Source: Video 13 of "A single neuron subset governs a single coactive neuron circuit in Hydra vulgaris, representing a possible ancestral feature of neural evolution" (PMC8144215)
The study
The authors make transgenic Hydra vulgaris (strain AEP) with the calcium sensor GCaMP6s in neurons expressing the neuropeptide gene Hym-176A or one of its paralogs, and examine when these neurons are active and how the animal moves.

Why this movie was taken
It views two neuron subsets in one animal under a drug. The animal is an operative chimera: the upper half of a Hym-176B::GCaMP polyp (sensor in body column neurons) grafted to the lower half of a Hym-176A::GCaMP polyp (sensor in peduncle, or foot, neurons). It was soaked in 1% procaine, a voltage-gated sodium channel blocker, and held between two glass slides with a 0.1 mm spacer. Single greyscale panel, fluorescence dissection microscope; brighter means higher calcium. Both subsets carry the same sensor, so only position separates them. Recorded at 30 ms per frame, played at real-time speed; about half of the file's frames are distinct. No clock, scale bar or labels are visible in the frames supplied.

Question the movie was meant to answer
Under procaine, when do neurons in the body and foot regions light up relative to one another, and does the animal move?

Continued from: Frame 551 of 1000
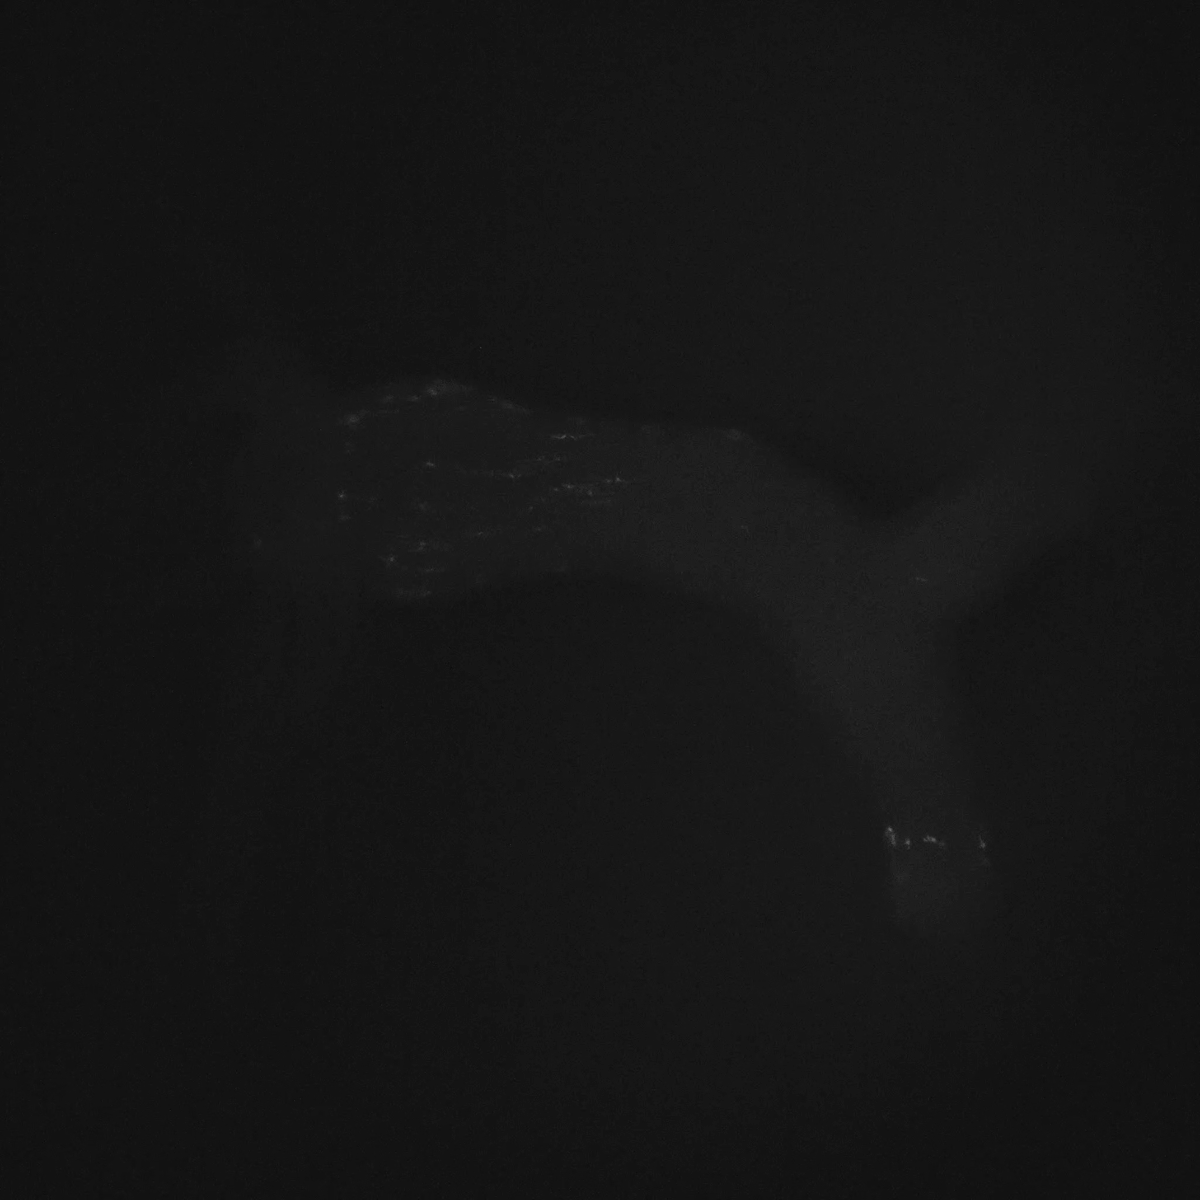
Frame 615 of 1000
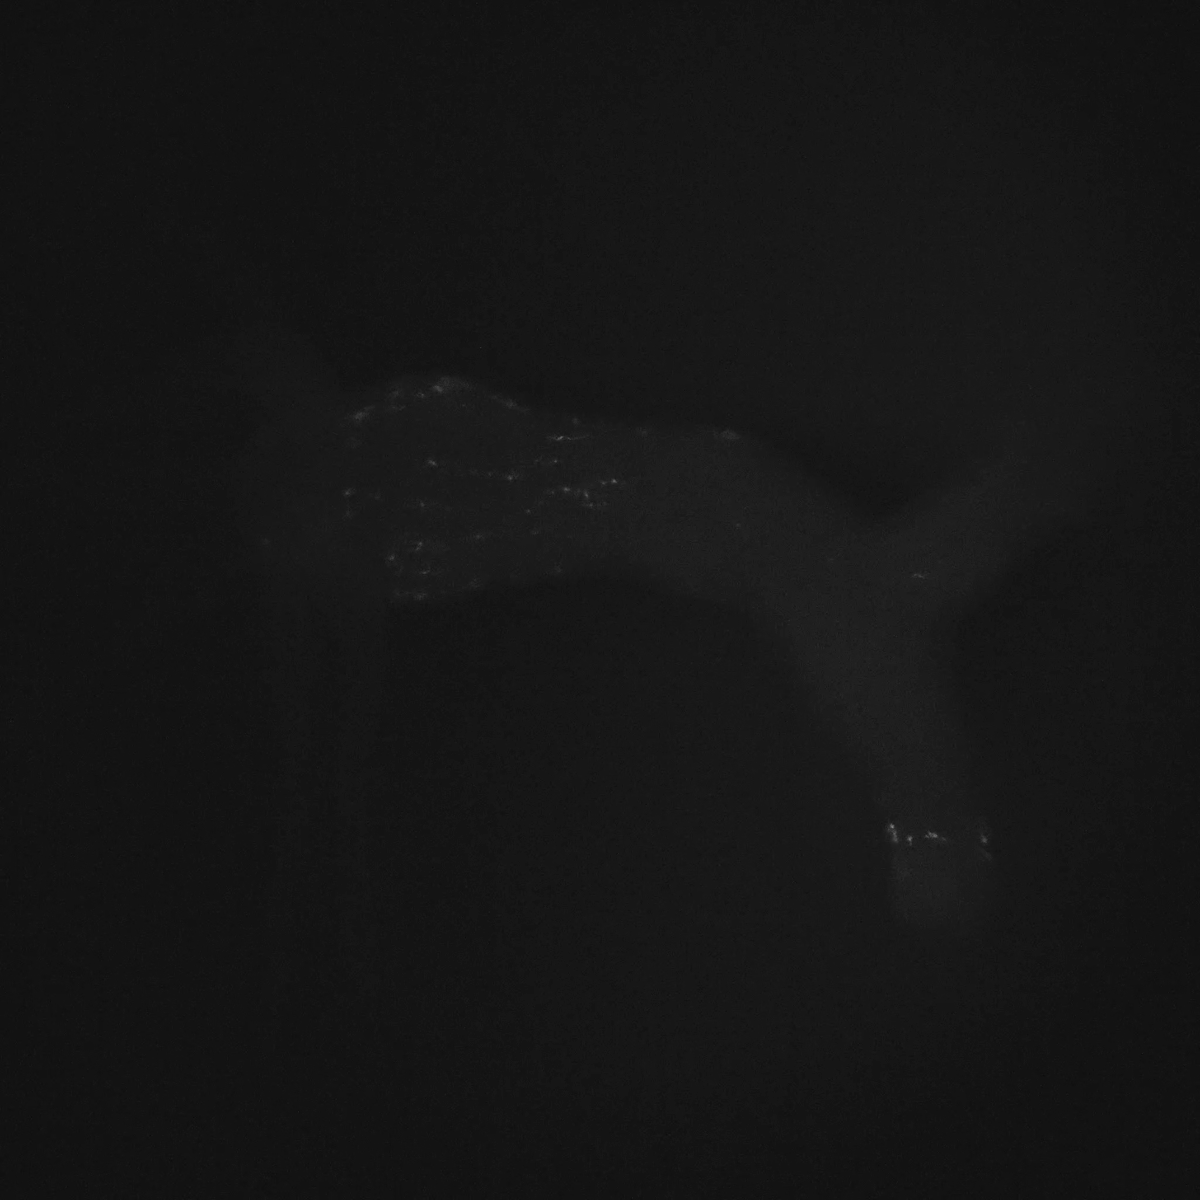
Both groups now fire again within the same burst, so the third volley is really a train. After their second step, the Hym-176B neurons of the column hold their calcium up, then step up once more to their highest level so far. The Hym-176A neurons of the peduncle do not answer the column's second step at the usual 0.2 s lag; they keep dimming, then rise sharply about 0.4 s after it, to their highest level as well. That rise comes with the column's third step and slightly before it, by under a tenth of a second. The column therefore does not always lead: the peduncle may have answered the second step late, or may be able to fire first or share a driver with the column. The cell near the bud base and one along the column's edge are also brighter, which suggests stronger firing or wider recruitment.

The upper column keeps shortening, by about 4% here and about 8% since the burst began, and it widens as it does so. The peduncle row moves toward the head but keeps its distance from the bud base. Shortening that quickened with the volley and continues through the train fits weak residual contraction, though the earlier slow drift contributes. The tentacles also swing, with no clear timing to the firing.

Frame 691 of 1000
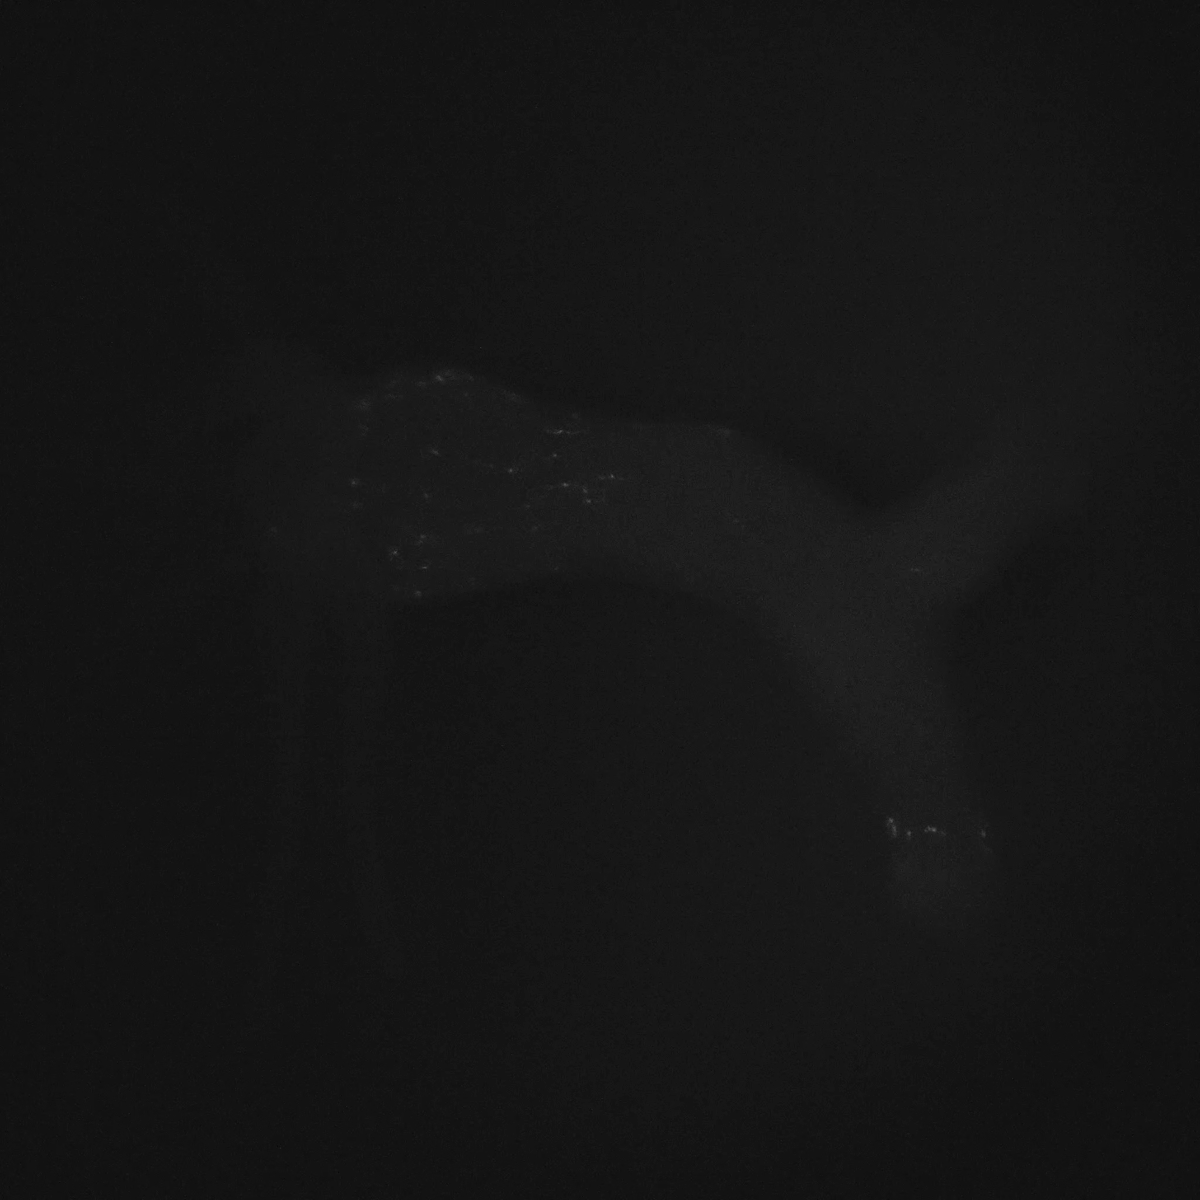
The Hym-176B neurons of the column are now recovering: their calcium falls gradually over about a second, with no new synchronous rise. The weaker cells along the column's edges and near the bud base fade most, while a cluster of cell bodies and lengthwise neurites in the mid column stays visible. The Hym-176A neurons of the peduncle also dim slowly but remain distinct. This shared decline probably reflects calcium clearance and GCaMP6s decay after firing has stopped or slowed, and because it is so gradual, a few further spikes could be hidden in it.

The cells nearest the head continue to edge toward the mid column, shortening that upper stretch by roughly 3%, and the mid column shortens by a similar fraction, while the upper column widens by about 6%. The peduncle row keeps its distance from the bud base and simply shifts with the body. The shortening is slower than during the burst and keeps slowing as calcium falls, as expected if weak muscle contraction outlasts the firing and then wanes; passive settling could add to it. The tentacles still swing, without a matching neuronal event.

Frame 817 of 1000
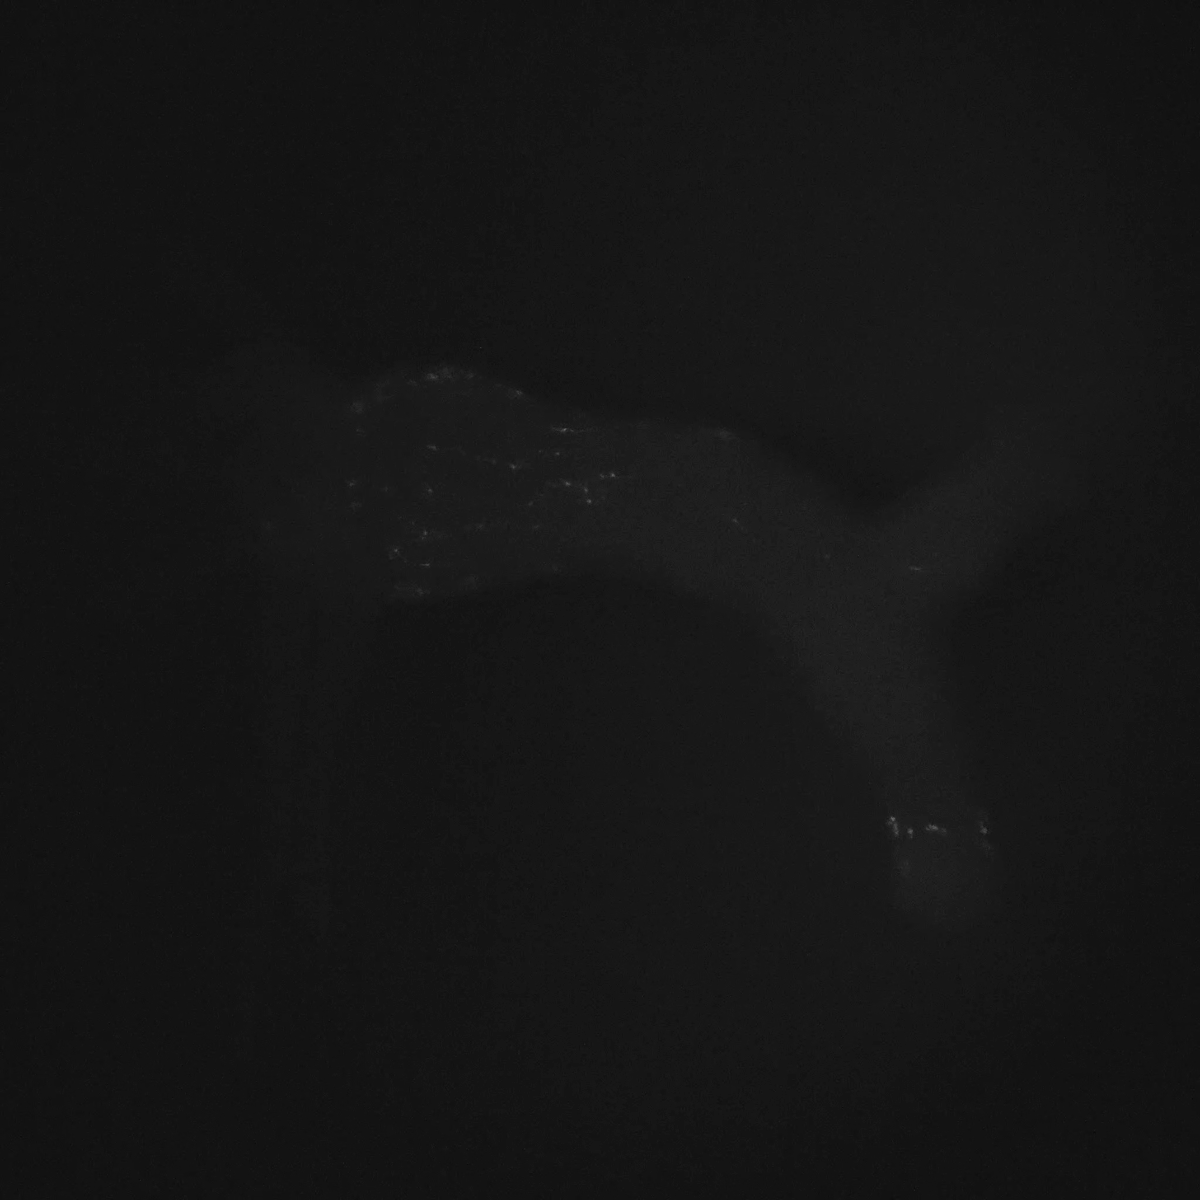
Both neuron groups fire a fourth volley, column first. Before it, Hym-176B neurons in the column and Hym-176A neurons in the peduncle lose calcium together for over a second and a half, as the sensor recovers from the previous activity. Then column cells, their lengthwise neurites and the bud-base cell brighten while the peduncle row is still dim, and the peduncle row rises about 0.13 s later. The column-first order has thus returned after the burst in which it broke down, again supporting coupling across the graft.

Weak cells also appear farther down the column toward the bud, about as bright as in the burst, so recruitment has been regained rather than clearly widened. The pause since the last discharge of the burst, about 3.3 s, is as long as the one between the first two volleys, so the rhythm may simply restart after each discharge.

The upper column stops shortening during the pause and has already begun to lengthen slowly before the volley. The volley does not visibly interrupt this, although a delayed response would not yet show. The tentacles still swing before the volley, without a matching neuronal rise.

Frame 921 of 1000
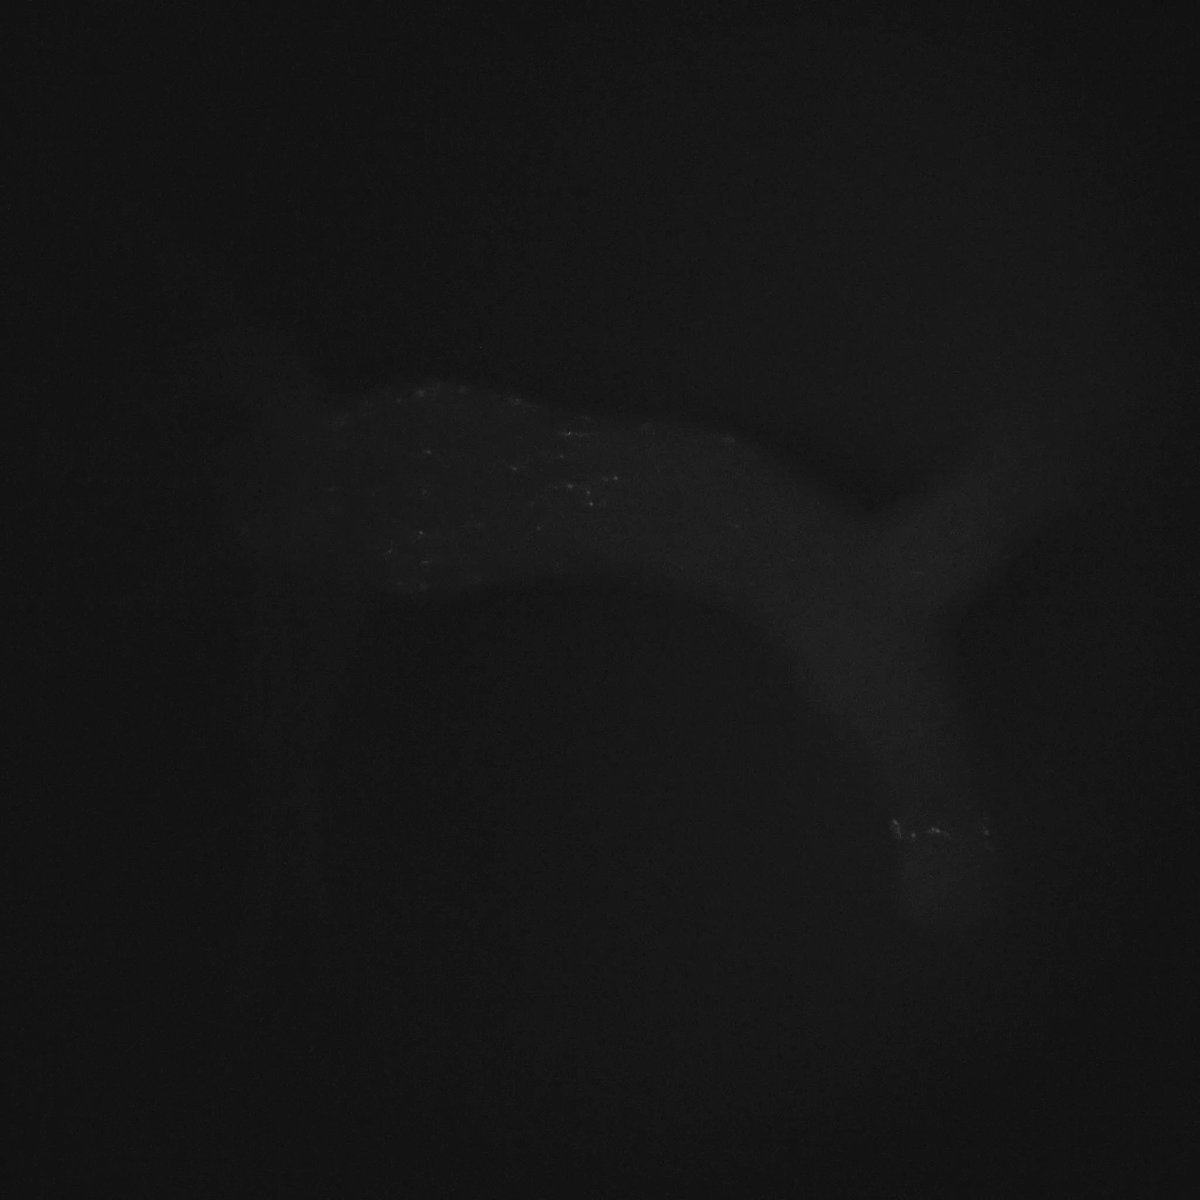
Both neuron groups are recovering from the fourth volley. Over about a second and a half, the Hym-176B neurons of the column dim steadily with no new shared rise. The weak cells of the lower column and the bud-base cell fade almost to background, while mid-column cell bodies and the Hym-176A peduncle row dim but stay distinct. This resembles the earlier decays, probably calcium clearance and slow sensor release.

The delayed shortening that might have followed this volley does not appear. Instead, the upper column lengthens and narrows: the cells nearest the head move headward, away from the mid-column cluster, by about 10%, while the column narrows by about 7%. This continues a trend that began before the volley, and it undoes much of the earlier widening and shortening. Relaxing longitudinal muscle, weak circular muscle tone or passive elastic and fluid shifts could each do this. The peduncle row merely shifts with the body. So a single volley of this strength is not followed by contraction, unlike the quickened shortening that came with the third volley's burst.

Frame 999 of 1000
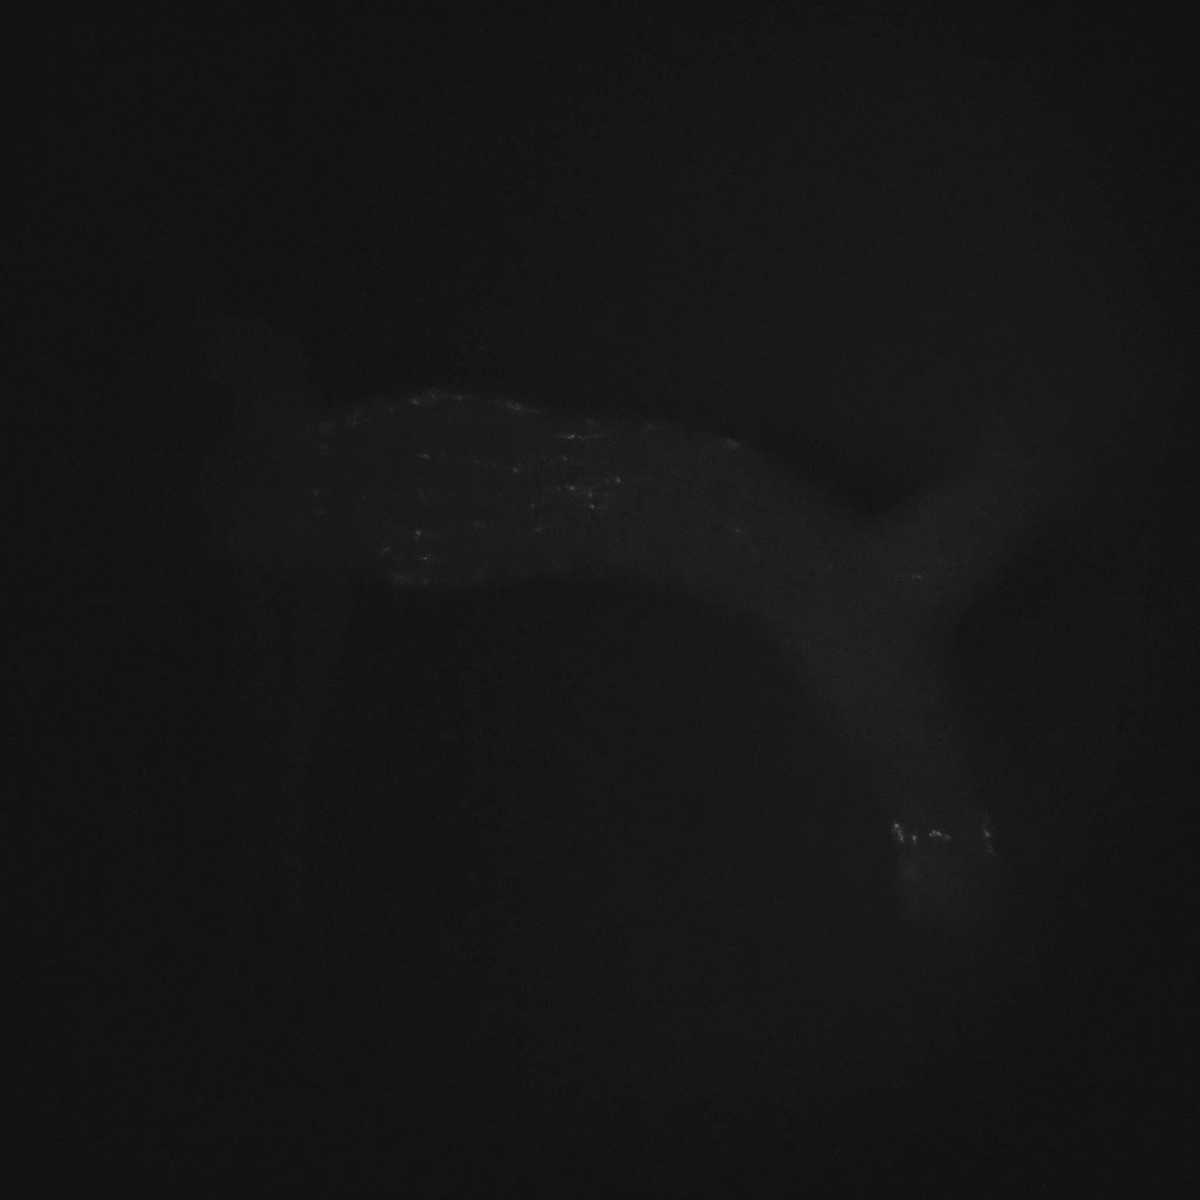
Both groups fire a fifth volley, again column first. After calcium reaches its low point, Hym-176B cell bodies and lengthwise neurites across the column brighten together while the Hym-176A peduncle row is still dim; the peduncle row rises sharply about 0.15 s later. All five volleys have now begun in this order with a similar lag, which strengthens the evidence for coupling across the graft under procaine, probably through spikes that do not depend fully on sodium channels. The bud-base cell rises with the column, before the peduncle, so it may belong to the column network or lie on a footward path. A shared driver with a slower peduncle response remains possible, and the peduncle's second rise in the third volley, which slightly preceded the column's step, fits that better than a strict footward chain.

The upper column keeps narrowing, and its head-side cells move headward by about 7%, the opposite of a longitudinal contraction, with no break at the volley. The peduncle row keeps its distance from the bud base. Across the movie, only the third volley's burst comes with clearly quickened shortening, and that is small, suggesting a strong but perhaps incomplete block in transmission to muscle or in muscle excitability; slow shape changes and tentacle swings persist, so the animal is not motionless.

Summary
Hydra's nerve net coordinates a two-layered muscular tube without a brain. Here GCaMP6s reports calcium in Hym-176B neurons of the column and Hym-176A neurons of the peduncle, joined by a graft. I estimate times at about 15 ms per file frame, from the 30 ms recording interval and the repeated frames.

Both groups are near baseline at first. Volleys then light the column at about 1.6, 4.9, 7.7, 12 and 14.5 s, and the peduncle answers each one. Within each group, cells brighten together in 0.1 to 0.2 s and then dim over one to two seconds. The third volley is a burst: the column steps up three times, half a second apart, and the peduncle twice.

Coordinated activity therefore persists in procaine, perhaps through calcium channels or an incomplete sodium channel block. The upper column slowly shortens by about 17% and widens by about 23%, then largely reverses, and the tentacles swing. The shortening quickens about two and a half times as the third volley starts; the other volleys bring no clear contraction.

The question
The movie answers this fairly well. Column neurons light up first and peduncle neurons follow by about 0.13 to 0.2 s at the start of all five volleys. Frame 339 shows the column lit while the peduncle is still dim. The exception lies inside the third volley: the peduncle does not answer the column's second step at this lag, and its own second rise comes slightly before the column's third step. Different sensor levels or a shared driver could produce the usual order, so footward conduction is not proven.

The body is not motionless, but movement is small. In the paper's untreated chimera, the same two groups light up and the animal shortens from a long tube to a rounded body, roughly halving its length, with movement starting as the peduncle fires. Procaine thus probably uncouples firing from most contraction, although this compares two different animals.

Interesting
First, single discharges recur every 2.5 to 3.3 s, and the pause after the burst, counted from its last step, is no longer than the first pause. A pacemaker that restarts after each discharge could explain this. I am moderately sure of the rhythm, less of the restart, which rests on one burst. Longer recordings, with calcium channel or gap junction blockers, would test it. Column and peduncle neurons both belong to innexin 2-expressing populations (PMC10942621), so gap junctions are a plausible link.

Second, a cell near the base of the presumed bud lights up with the column, and weak lower-column cells are clearest from the burst onward. They may bridge the two groups. I am fairly sure that the bud-base cell fires, but not of its subset or role. In situ hybridisation and laser ablation of these cells would test this.

Third, the upper column shortens faster with the burst but lengthens straight through the last two volleys. Residual muscle contraction that needs repeated firing, on top of slow tone or passive fluid shifts, could cause this; my confidence is moderate for the step and low for its cause, because the step already begins with the burst's first discharge. Muscle calcium imaging, with and without procaine, would separate them.

